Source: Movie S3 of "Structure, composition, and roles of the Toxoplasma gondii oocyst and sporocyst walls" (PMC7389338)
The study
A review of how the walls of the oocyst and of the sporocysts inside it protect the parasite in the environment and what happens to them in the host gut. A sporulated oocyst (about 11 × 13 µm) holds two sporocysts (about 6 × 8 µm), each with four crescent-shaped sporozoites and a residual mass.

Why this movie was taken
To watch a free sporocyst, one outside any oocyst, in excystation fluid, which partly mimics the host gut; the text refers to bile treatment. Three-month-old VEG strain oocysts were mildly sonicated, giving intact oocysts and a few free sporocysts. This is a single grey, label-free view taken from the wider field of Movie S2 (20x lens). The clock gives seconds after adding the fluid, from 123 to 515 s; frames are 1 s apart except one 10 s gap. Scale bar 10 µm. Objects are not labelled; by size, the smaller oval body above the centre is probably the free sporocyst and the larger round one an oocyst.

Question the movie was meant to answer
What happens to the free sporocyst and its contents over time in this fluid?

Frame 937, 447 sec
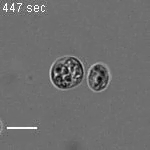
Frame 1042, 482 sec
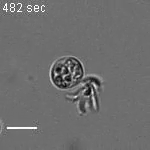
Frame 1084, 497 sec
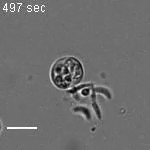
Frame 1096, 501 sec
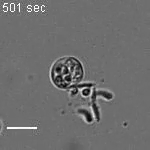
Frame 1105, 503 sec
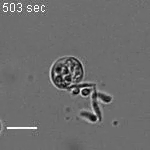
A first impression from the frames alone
A late surge of internal stirring precedes wall opening by about 18 s. From the notes: contents change slowly until about 462 s, are rearranged almost every second from 463 s even when the body barely turns, and the wall is open by 481 s. The sheets sample this sparsely (460, 471, 482 s). They do show a different, coarser pattern at 471 s, while the oocyst pattern holds still, so a focus jump is unlikely. Known from other work: bile can stimulate sporozoite motility. Inference: either sporozoites activate first and push on weakened sutures, or a first small suture leak lets fluid in and activates them, so the surge would be the first sign of opening, not its cause. The leak-first order is not considered in the notes.

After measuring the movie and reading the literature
Parasites start churning 18 seconds before shell opens
In one free Toxoplasma sporocyst the contents change within a second or a few from slow drift to churning, about 18 s before the shell splits; the authors already point out rising movement before opening, and neither of the two other sporocysts that could be timed repeated this 18 s pattern.

What could not be tested comes first: with no dye or motility inhibitor, neither the cause of the churning nor its role in opening can be decided, and the 18 s pattern is seen in 1 of 3 sporocysts that could be timed.

A free Toxoplasma sporocyst drifts in bile-containing fluid and splits at 481 s. The reader noticed late stirring inside it. That is real. With position and tilt aligned, the pattern one second later correlates at 0.90 until 462 s and at 0.58 afterwards, the strongest change in the closed record. Strong changes occur in 15 of 18 late pairs against 1 of 39 just before. The neighbouring oocyst stays at 0.99-1.00 and does register the true focus shift at 160-168 s. Movie S2, the original field, shows the same step.

Rolling was the main worry. Earlier changes reverse, as rolling would. At 461-466 s the contents still resemble earlier views (0.79), so the first 3-4 s may be rolling; after 466 s they match none (0.46). In-plane rotation does not rescue late pairs. Drift and tilt rise modestly. The contents are truly rearranging, most simply because sporozoites have become active (inference).

At 462 s outline, halo and brightness show no step, and nothing is detected outside until 477 s, by a measure that clearly detects escape after opening and in another sporocyst. In the last 3-4 s the outline shrinks and a faint outside signal appears, so a gap may exist then. Activation in a closed-looking wall is favoured; a leak too small to see is not excluded. Partial suture opening does occur: granules leak locally from a second free sporocyst, and Fig. 6 shows a slightly open suture.

That second sporocyst has ordinary correlations at 290-294 s and 304-306 s and leaks at about 308 s; 294-304 s is unrecorded, so a burst could hide there, but not a continuous 18 s surge. In S4, bursts run from about 206 s to opening at about 280 s, measured without tracking.

The paper already reports the core: the S3 legend notes increasing movements before opening, and the text describes movement inside intact sporocysts combining with weak plate junctions, citing older work not readable here. Figs 6, 7 and S1 give no time course. What is left is a measured onset in one sporocyst and its failure to repeat in two; searches found no paper timing this.

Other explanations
1) Leak first: a suture gap admits fluid and activates the parasites (about 22%). The needed test, a dye that cannot cross the wall, cannot be run. For: the second free sporocyst leaks granules through a local gap about 3-4 s before it is fully open, and Fig. 6 shows a sporocyst slightly open along one suture, so partial openings exist. In the main sporocyst the surroundings show a faint signal in the last 4 frames (up to 5 pixels) and the outline shrinks, so a gap could be present from about 477 s. Against: neither sign is present at 462 s. A gap below the resolution, or bile crossing an unbroken wall, remains possible.
2) Out-of-plane rolling throughout (under 5%). For: leaves the outline unchanged, probably explains earlier reversible changes, and could explain 463-466 s. Against: later patterns match no earlier view. Its third axis was not measured directly.
3) Focus shift or splice (under 2%): oocyst control steady and clock continuous.
4) Passive swirling as the tense wall relaxes (about 3%): little outline change until the last seconds.

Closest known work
PMC7389338 (source, opened) is the nearest: same movie, same claim of rising movement inside intact sporocysts before opening. Left as new: the measured abrupt onset and about 18 s lead in one sporocyst, and two others that do not repeat it. PMC5027544 (passages opened): bile excystation of sonicated sporocysts and the sutured four-plate wall; no timing of internal movement in the passages read. PMC7248298, PMC8496345 and PMC3261165: passages opened, no such timing in them. Christie 1978, and McKenna and Charleston 1982, are cited by the source for movement inside sporocysts and were not readable here.

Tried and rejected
First tracker with free axes failed at contact with the oocyst; replaced. A sharp drop at 294 s in both free sporocysts is the recording gap. A brief dip in the second free sporocyst at 280-283 s (0.58-0.78) recovers and is about 25 s before its leak; it may be a short burst or rolling and was not counted as a surge. S4 used a fixed mask without tracking, so some of its drops may be rolling or spill-over from the neighbour, whose own correlation dips to 0.69 at 230-236 s. A survey of S2 oocysts showed late stirring in several, but inner openings could not be timed. The third free sporocyst in S2 was disturbed by the focus shift near 164 s.

